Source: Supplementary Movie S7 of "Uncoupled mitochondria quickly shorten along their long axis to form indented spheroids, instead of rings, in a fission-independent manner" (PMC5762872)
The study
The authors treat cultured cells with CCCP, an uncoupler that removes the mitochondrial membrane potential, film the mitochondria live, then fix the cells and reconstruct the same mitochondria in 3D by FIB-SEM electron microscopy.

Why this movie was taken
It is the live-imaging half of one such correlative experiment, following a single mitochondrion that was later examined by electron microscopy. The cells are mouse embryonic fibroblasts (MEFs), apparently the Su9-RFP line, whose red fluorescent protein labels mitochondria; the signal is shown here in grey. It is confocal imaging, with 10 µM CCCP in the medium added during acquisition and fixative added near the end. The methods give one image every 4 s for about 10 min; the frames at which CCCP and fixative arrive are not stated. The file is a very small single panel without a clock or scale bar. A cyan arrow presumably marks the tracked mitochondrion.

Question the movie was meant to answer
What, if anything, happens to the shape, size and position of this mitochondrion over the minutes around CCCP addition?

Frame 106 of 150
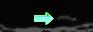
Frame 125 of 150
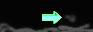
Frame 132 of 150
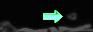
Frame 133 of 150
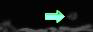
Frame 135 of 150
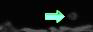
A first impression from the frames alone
A motile tubule becomes a compact hollow body that never re-extends. Seen: the tubule at frames 106-107 is an open C at frame 111 and has a dark centre inside a matrix-RFP rim at frame 115. The compact form lasts to frame 150, though the hollow is barely resolved by then. Earlier folds (frames 83-86 and 97-99) reopened. Known: ring- or cup-like mitochondria have been described after CCCP in other work. Inference: bending is not the new event. A later step that stops re-opening is, and loss of potential is the likely but unproven trigger.

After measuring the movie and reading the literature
Uncoupled mitochondrion curls into a lasting hollow cup
In this one filmed cell, some minutes after an uncoupler was added, a worm-shaped mitochondrion curled into a C and closed into a compact body that did not lengthen fully again, and the paper's own electron microscopy shows that body is a one-sided cup with no hole through it.

No vehicle-treated movie exists and this film carries no potential dye, so the trigger cannot be tested here. What can be tested is the shape change, in one organelle and one event.

It is real. The arrowed mitochondrion bends from a tubule into an open C at frames 110-112, closes by 113, and has a dim centre in a brighter rim at 115-116. Its length falls from about 19 px to about 10 px, and none of 40 measured frames from 111 on exceeds 12.7 px. Total signal is unchanged across closure, so no large piece was lost. The hollow is weaker evidence than the compact shape: it is resolved in 15 of 31 compact frames, against 1 of 25 before, and in 1 of the last 6.

Two earlier folds, at 86-87 and 97-100, reopened. Round spots also appeared before the drug at 5, 8 and 9 and reverted, so compactness alone is not drug-specific; persistence is. The final form lasted about 32 frames, two minutes at 4 s per frame, before the organelle dimmed and went still near 145, probably fixation, though the neighbouring network does not confirm that frame. 'Never re-extends' needs trimming: a short tail grew and withdrew in 117-132.

In 5 of 5 other movies opened, the tracked organelle gains a lasting ring or bulb after the label. Hollow frames go from 0/57 to 18/20 in S1 and from 2/31 to 20/20 in S2; S4 is less clean, 12/31 to 18/20, where the network touches the tubule. Only S1 and S2 round up fully, and S3 lengthens again for a while, so permanence of shape should not be generalised. Potential loss fits as the trigger, since TMRE falls at once in other cells (Fig. S1), but this organelle closed about five minutes after the label, later than the paper's typical tens of seconds.

What the body is has already been answered. Fig. 5a-c reconstructs this same mitochondrion as a cup with thick edges, a thin floor and no through hole, against a fused ring, an overlapping curl or a solid sphere. The text names this movie, Fig. 2a describes bending then shrinking, and Fig. S8 draws the sequence. Cup-like spheroids after CCCP were known before.

Left over are timing details of one organelle, and an untested idea that the cup's low lip records the mouth of the C. The finding is confirmed, reasonably read, and already in the source paper.

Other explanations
1. Closed ring by end-to-end fusion. For: C ends meet at 113. Against: no through hole in EM of this organelle. ~3%.
2. Overlapping curl or end-on tubule. For: compact looks at 5, 8, 9 and 86-87 were transient. Against: EM cup; ~2 min persistence. ~2%.
3. Osmotic swelling to a solid sphere. For: rounder body; hole unresolved in 16 of 31 compact frames. Against: EM cup with cristae; paper reports no typical matrix swelling. ~2%.
4. Made by fixation. Against: closure at 113 precedes tail growth and retraction in 117-132. ~2%.
5. Compression, arrow or focus artefact for the ring. For: 93x32 px, chroma ringing, f100 false positive. Against: clear at 115-116 away from the arrow; signal steady. ~2% for the ring, likely for its loss in the last frames.
6. Spontaneous, light- or ageing-induced curl, not CCCP (a question of cause, separate from 1-5). For: late onset, no vehicle. Against: 5 of 5 sisters change only after the label by eye. ~10-15%.

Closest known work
PMC5762872 (opened; source): same organelle, same event, with the EM answer. PMC4247758 (opened) is the nearest other paper: ring or cup-like mitochondrial spheroids with a lumen after CCCP, needing mitofusins and restrained by Parkin; same end shape, but a letter with no single-organelle movie. PMC4332965 (not opened; opening lines): reply on CCCP spheroids in MEFs. PMC6798875 (not opened): Miro1-dependent calcium shape transition, different trigger. Self-fused 'donuts' (source refs 12, 21) known only through the source's Discussion. Left as new: only timing details of one organelle (2 reopened folds before the lasting one, lag, short tail).

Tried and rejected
Centre-to-rim ratio from a fitted circle was noisy on tadpole shapes; replaced by enclosed-hole depth. Segmentation failed against the arrow or network (list; f90 under-segmented), judged by eye. Feret values in S2, S4, S5 merge neighbours and are not used; S4 hole depth before the label is contaminated. Network correlation gave no clear fixation frame, and the left network kept changing to 150, against a sharp fixation at 145. Searches for primary donut and spheroid papers did not return them.

